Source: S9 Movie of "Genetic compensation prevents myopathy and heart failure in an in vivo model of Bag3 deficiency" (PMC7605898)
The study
Mutations in human BAG3 are linked to dilated cardiomyopathy and myofibrillar myopathy. The authors study heart and skeletal muscle in living zebrafish embryos in which bag3 is either mutated with CRISPR/Cas9 or knocked down with a morpholino (an antisense oligonucleotide).

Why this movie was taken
It belongs to the functional assessment of the heart. The embryo is wild type and was injected at the one-cell stage with MO-bag3 (200 µM), which targets the splice donor site of bag3 exon 2. Heart measurements in the paper were made at 72 hours post fertilization; the age is not given for this movie itself. The view is a single panel of transmitted light, apparently with no fluorescent marker, so colours and dark areas are not reporters. Movies were recorded on a Leica DM IL LED microscope. The heart is the subject, but no structure is labelled in the frames. No clock or scale bar is visible, and frame rate and scale are not stated.

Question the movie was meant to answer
How does the heart contract in a wild-type embryo injected with the bag3 morpholino?

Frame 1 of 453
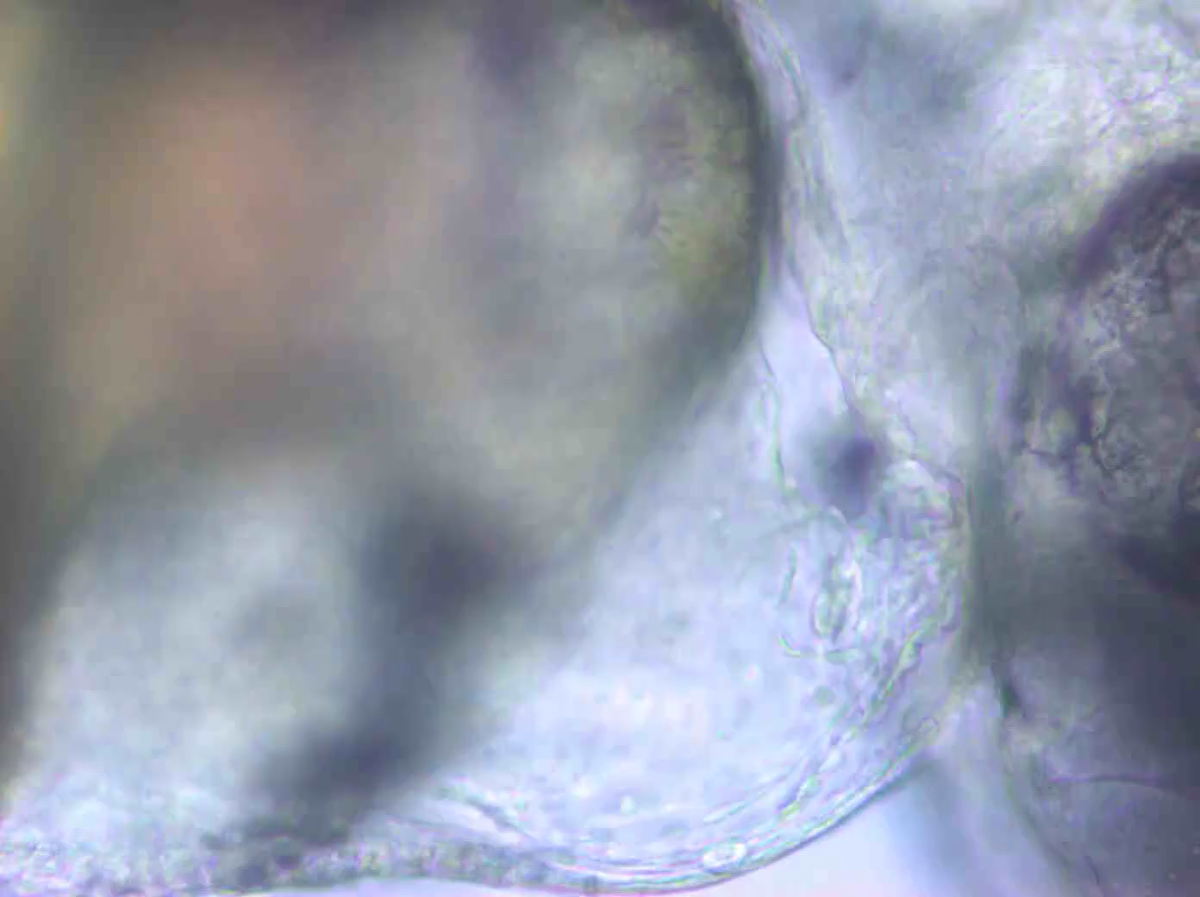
This is the heart of a living zebrafish embryo, a two-chambered pump beating inside the fluid-filled pericardial sac between yolk and head. Blood normally enters the thin-walled atrium, crosses the atrioventricular canal into the thicker ventricle, and leaves through the outflow tract as an electrical wave drives the chambers in sequence. In other systems, Bag3 works with Hsp70 and small heat-shock proteins at the Z-disc, helping to refold or clear proteins damaged by repeated contraction. The splice-blocking morpholino should lower Bag3 in this otherwise wild-type embryo, so the movie tests whether cardiac muscle still shortens strongly and rhythmically. Because embryos this small get oxygen by diffusion, they can survive even a failing heart.

The large, blurred mass is probably yolk, and the dark, rounded structure opposite it probably the pigmented eye. The finely textured, folded tissue on the head side is probably cardiac wall, perhaps ventricle, with the paler, granular region toward the yolk perhaps atrium or pericardial space. The thin curved layers beneath probably include the pericardial wall. The blurred dark patches are likely melanophores. One frame cannot give the phase of the beat, and without a control at the same scale, pericardial swelling cannot be judged.

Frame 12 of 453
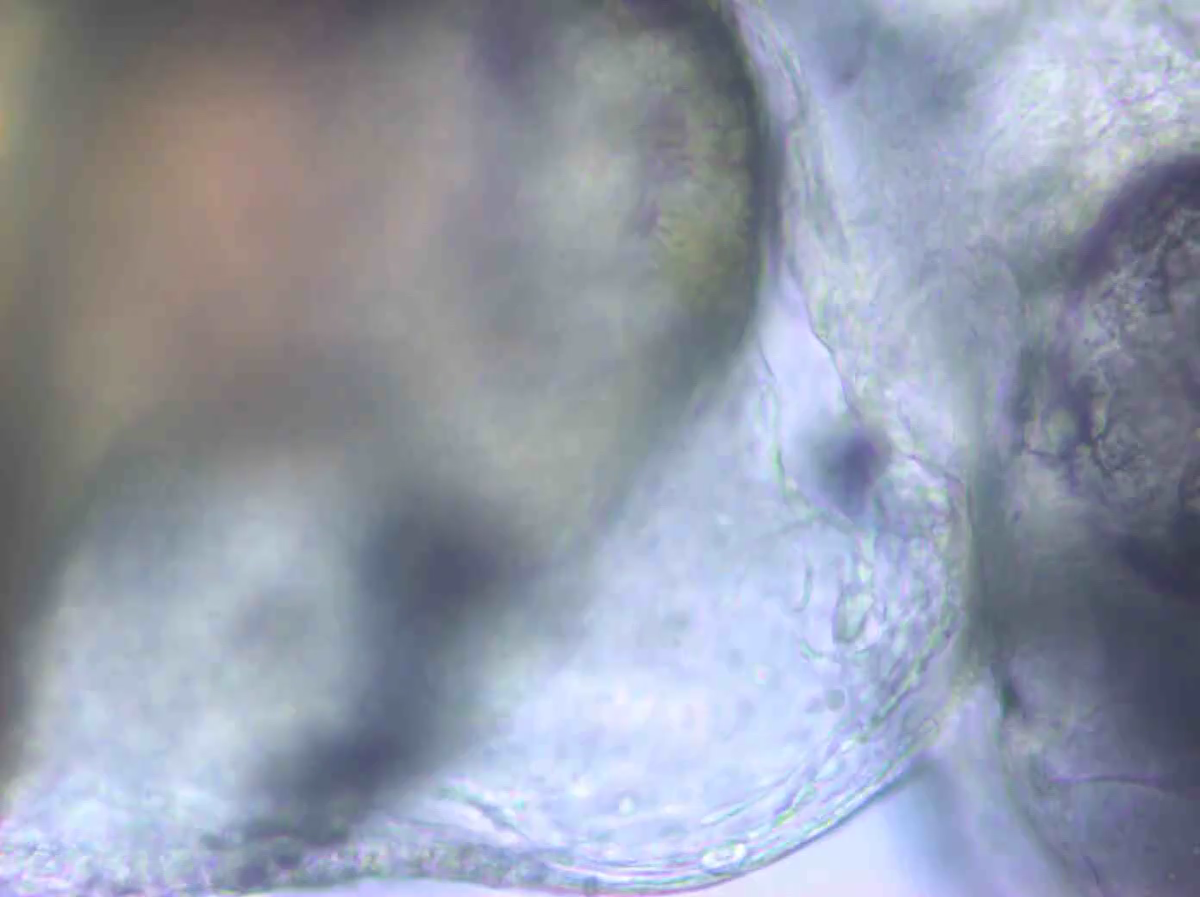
The heart appears to be relaxing and refilling: its beaded outer wall moves outward, toward the pericardial lining. It is still at first, then by frame 7 the beaded edge steps outward and narrows the fluid-filled gap beneath it, while the yolk-facing edge and the slit-like fold inside shift toward the head. A chamber that shortened would draw its outer wall away from the lining, so this is not a contraction of the beaded wall. The border next to the head hardly moves, which argues against drift of the embryo. Blood passing into the outer chamber from a neighbour on the yolk side would fit, as would rocking of the whole heart. The position holds through frame 12 only because one image is repeated, so it does not show a sustained state.

Underneath, calcium is probably being pumped back into stores, letting the sarcomeres lengthen. One small movement says nothing yet about force, rate or ejected blood.

The pale region toward the yolk stays still, favouring pericardial fluid over atrium. The dark patch beside the moving tissue also stays put, as a melanophore outside the heart wall would.

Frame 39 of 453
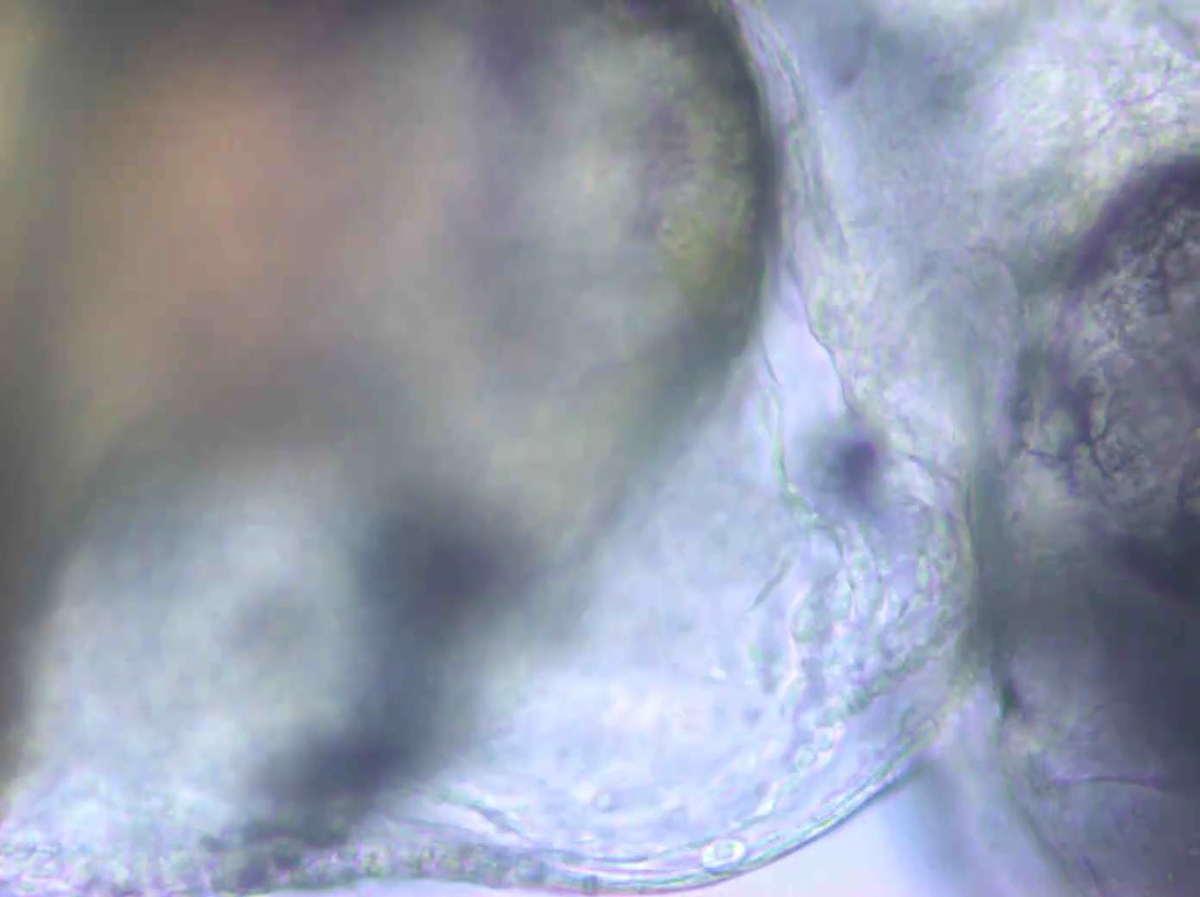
The heart fills and then contracts, the first contraction seen here. At frame 13 the thin strand running down from the yolk begins to straighten, and by frame 20 it is straight with a sharp lower corner. By frame 26 a thin, rounded outline has swollen toward the yolk, the beaded outer wall lies against the pericardial lining, and the front margin of the yolk is drawn toward the head. By frame 33 the wall has abruptly left the lining, which stays almost in place, opening a fluid-filled gap, and the strand slants headward. By 39 the wall is drawn in further and the inner tissue crowds together.

The rounded outline and the beaded wall are both fullest just before the retraction, so they do not simply alternate. If the beaded wall is ventricular, an action potential has probably released calcium and the chamber is shortening. The strand tightens as the yolk margin moves, perhaps because an atrial or inflow wall is contracting and pushing blood into the ventricle; passive tugging by the swelling heart could also explain it.

The moving outline enters the pale region, supporting pericardial fluid there. No blood cells can be followed across a valve, so wall motion does not yet show effective pumping.

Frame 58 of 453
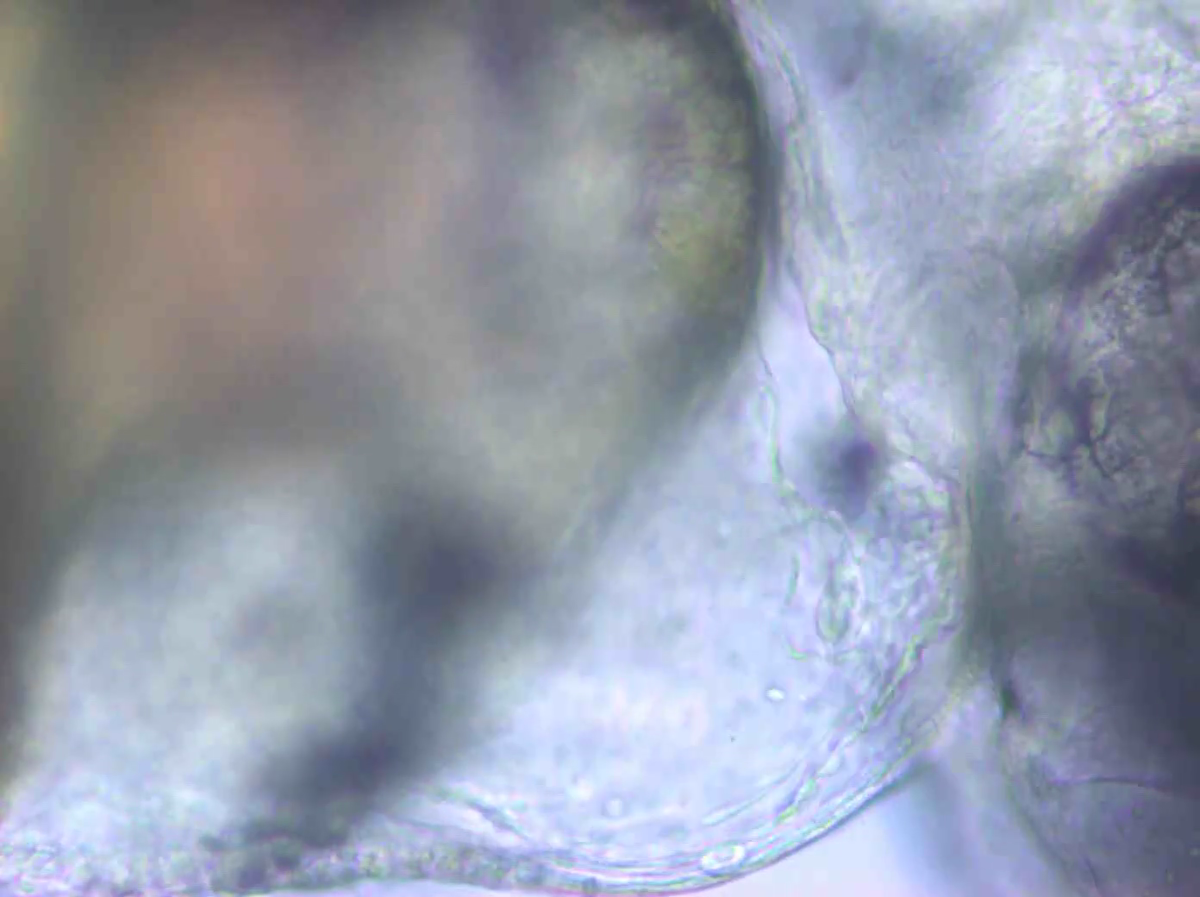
The heart stays contracted at first and then reverses: the beaded outer wall relaxes outward while the tissue facing the yolk draws in toward the head. The inner tissue is still bunched and the wall still retracted at frame 45. Between frames 49 and 52 the outer wall swings back toward the pericardial lining, and a narrow, closed loop of tissue takes form beside the yolk-facing edge, changing little by frame 58.

These opposite motions would fit a relaxing ventricle refilling from a neighbour on its yolk side, if the beaded wall is ventricular and the loop is a collapsed atrium or the canal. Underneath, ventricular calcium is probably being pumped back into stores, releasing the sarcomeres. Rocking of the whole heart could contribute. This return supports cyclic beating, and it repeats the outward wall movement seen up to frame 12.

A bright speck near the heart edge shifts headward too, consistent with fluid displaced by the beat. It crosses no visible valve, so forward blood flow remains unproven.

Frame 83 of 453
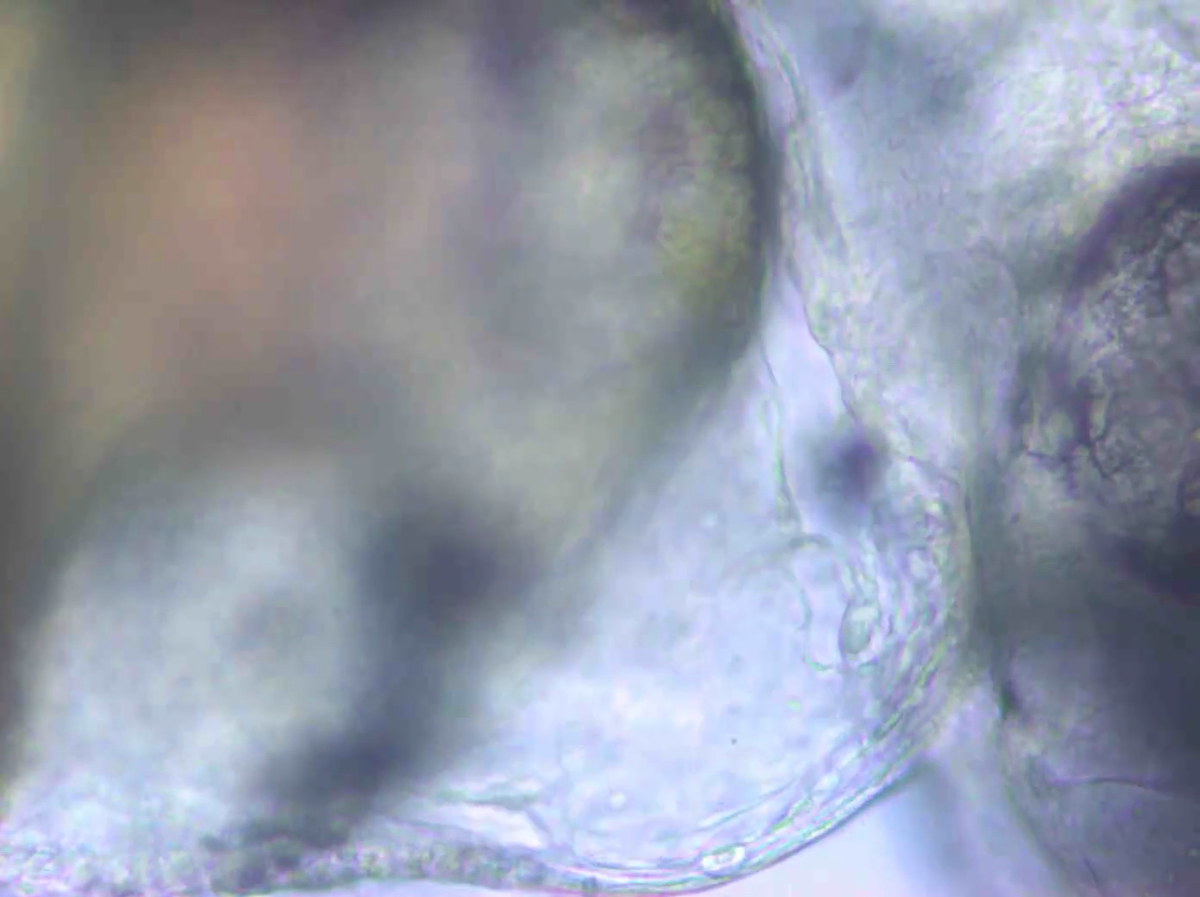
The ventricle, if the beaded wall is ventricular, stays relaxed and keeps filling slowly, and a thin-walled outline then begins to spread toward the yolk. After a pause to frame 62, the beaded wall creeps still closer to the pericardial lining and the small closed loop moves headward by 66. By frame 79 the strand from the yolk has a sharp lower corner, a thin arch spreads from it, and the front margin of the yolk starts to move headward; this persists at 83.

This repeats the start of filling seen at frames 13 to 20, strengthening the case for cyclic beating. The ventricle is not shortening in this interval, so nothing here shows the junction being pulled by ventricular contraction; rocking of the whole heart or tension in the inflow wall could carry the loop headward. The loop stays distinct as the outline expands beside it, so I now favour canal or cushion tissue over the collapsed atrium suggested at frame 58.

The wall remains out, as expected before a contraction rather than as a sign of weak emptying. The bright speck fades by frame 79, probably carried out of focus, and traces no valve crossing.

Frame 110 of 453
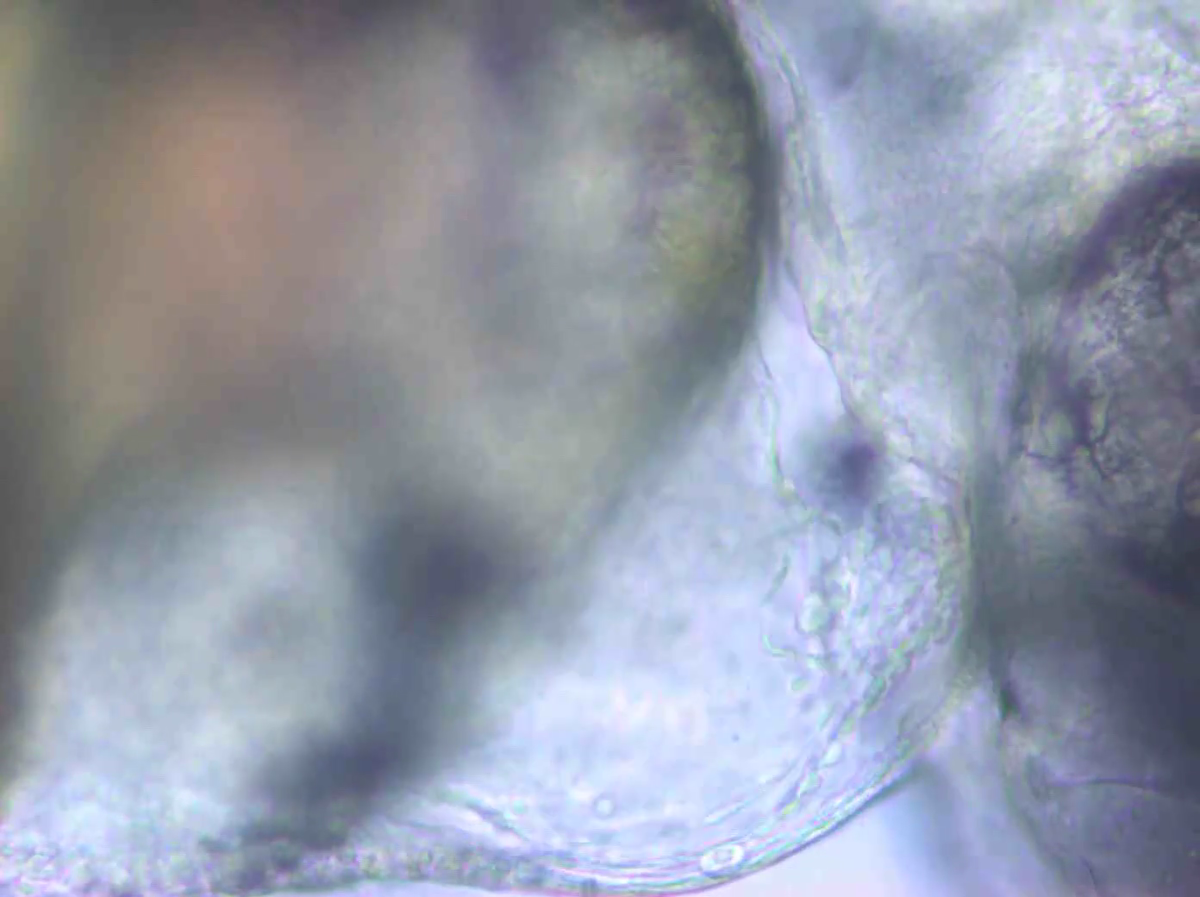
The ventricle, if the beaded wall is ventricular, reaches its fullest state and then contracts. At frame 84 the strand is straight, a faint outline bows toward the yolk, rounded profiles crowd the inner tissue and the beaded wall presses on the pericardial lining. By frame 91 the wall is leaving the lining, and by 97 a wide fluid-filled gap has opened and the strand slants headward. By 104 the wall is most drawn in and dense granules fill the tissue; by 110 it has already begun to move back outward.

The contraction begins 58 frames after that of frame 33 and follows the same order: both compartments full, then abrupt retraction, then granules. Calcium-driven shortening probably pulls the wall in. The yolk-side outline is still visible at 91 and shrinks afterward, so it does not empty before the ventricle contracts. Tilting of the whole heart could contribute.

The wall turns densely granular, perhaps as shortened cardiomyocytes crowd together or a different layer comes into focus. The myocardium can therefore still contract repeatedly after morpholino injection, but no blood cells show how much the heart ejects.

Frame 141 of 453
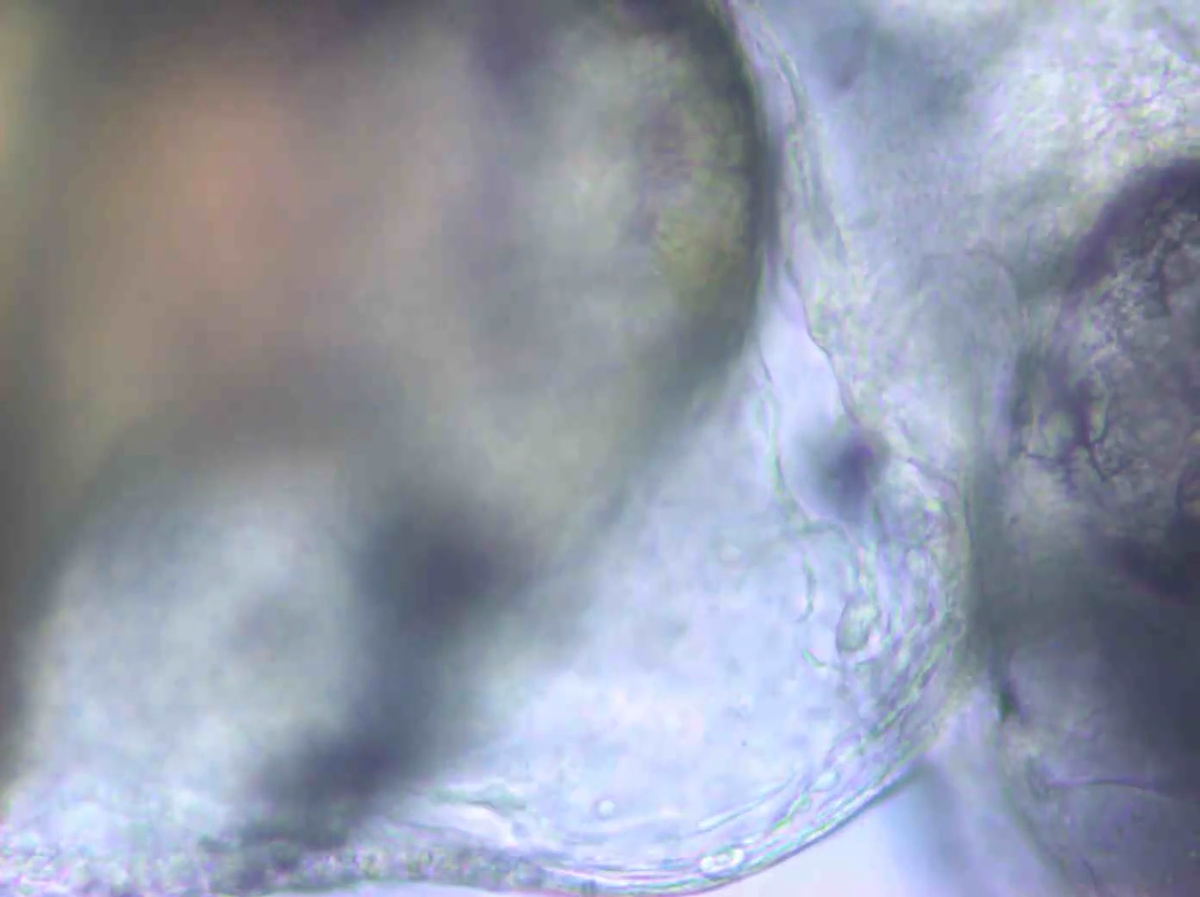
The ventricle, if the beaded wall is ventricular, completes its relaxation. The wall, already on its way out at frame 110, moves further by 117 and lies close to the pericardial lining by 123, where it stays through 141. Calcium is probably back in its stores, letting the sarcomeres lengthen and the chamber refill.

The closed loop shifts headward as the wall relaxes, as at frame 58. Blood leaving a yolk-side compartment for the ventricle would fit, though whole-heart rocking remains possible. By 136 the strand begins to straighten, the first sign of the next fast filling step.

The dense granules give way to looser, elongated folds. They could have been crowded cardiomyocytes, packed blood cells or tissue at another focal depth.

Wall retraction (beginning at 33 and 91) and return (about 52 and 117) recur roughly 58 to 65 frames apart, suggesting repeated, orderly relaxation despite the morpholino. Each image is repeated for six or seven frames, so a beat is sampled about nine times; without a frame rate this gives no heart rate.

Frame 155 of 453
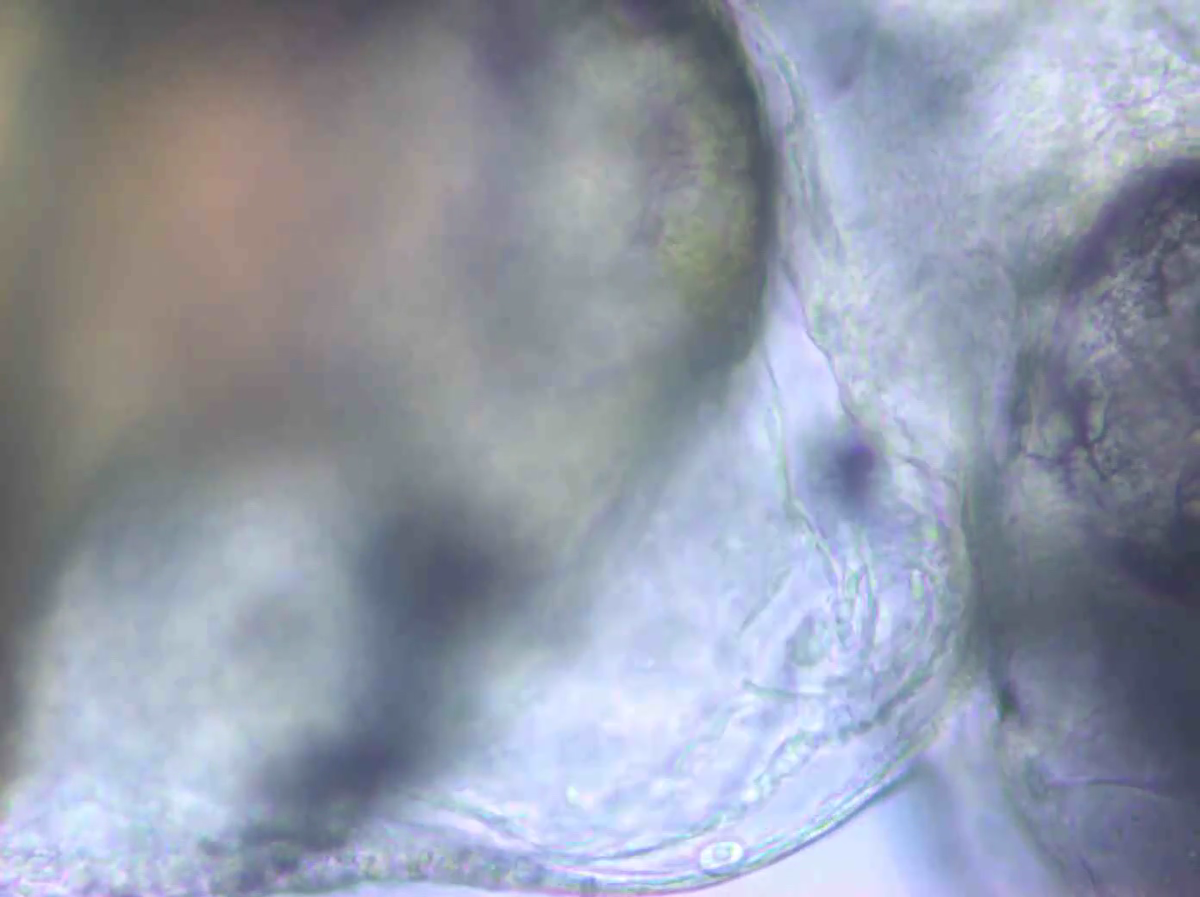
The ventricle, if the beaded wall is ventricular, contracts again, after the thin-walled outline on its yolk side has expanded. By frame 142 the strand is straight, an oval outline bulges from its lower end, the front margin of the yolk has moved headward and the beaded wall lies close to the pericardial lining. At 149 the oval is still broad and the inner tissue crowds together. By 155 the wall has pulled well away from the lining and the strand's lower end has moved headward.

The bulge could be an atrium filling from the veins. However, it is largest while the beaded wall is also fully out, so it could instead be the canal side of the ventricle, filled as an atrial or inflow wall contracts and tightens the strand. A spreading action potential would then release calcium across the ventricular wall. Moving blood cells would be needed to separate these.

Clear retraction comes 64 frames after that of 91, one sampled image longer than the previous interval of 58, so the movie gives no evidence of an irregular rhythm. The myocardium clearly still shortens despite the morpholino.

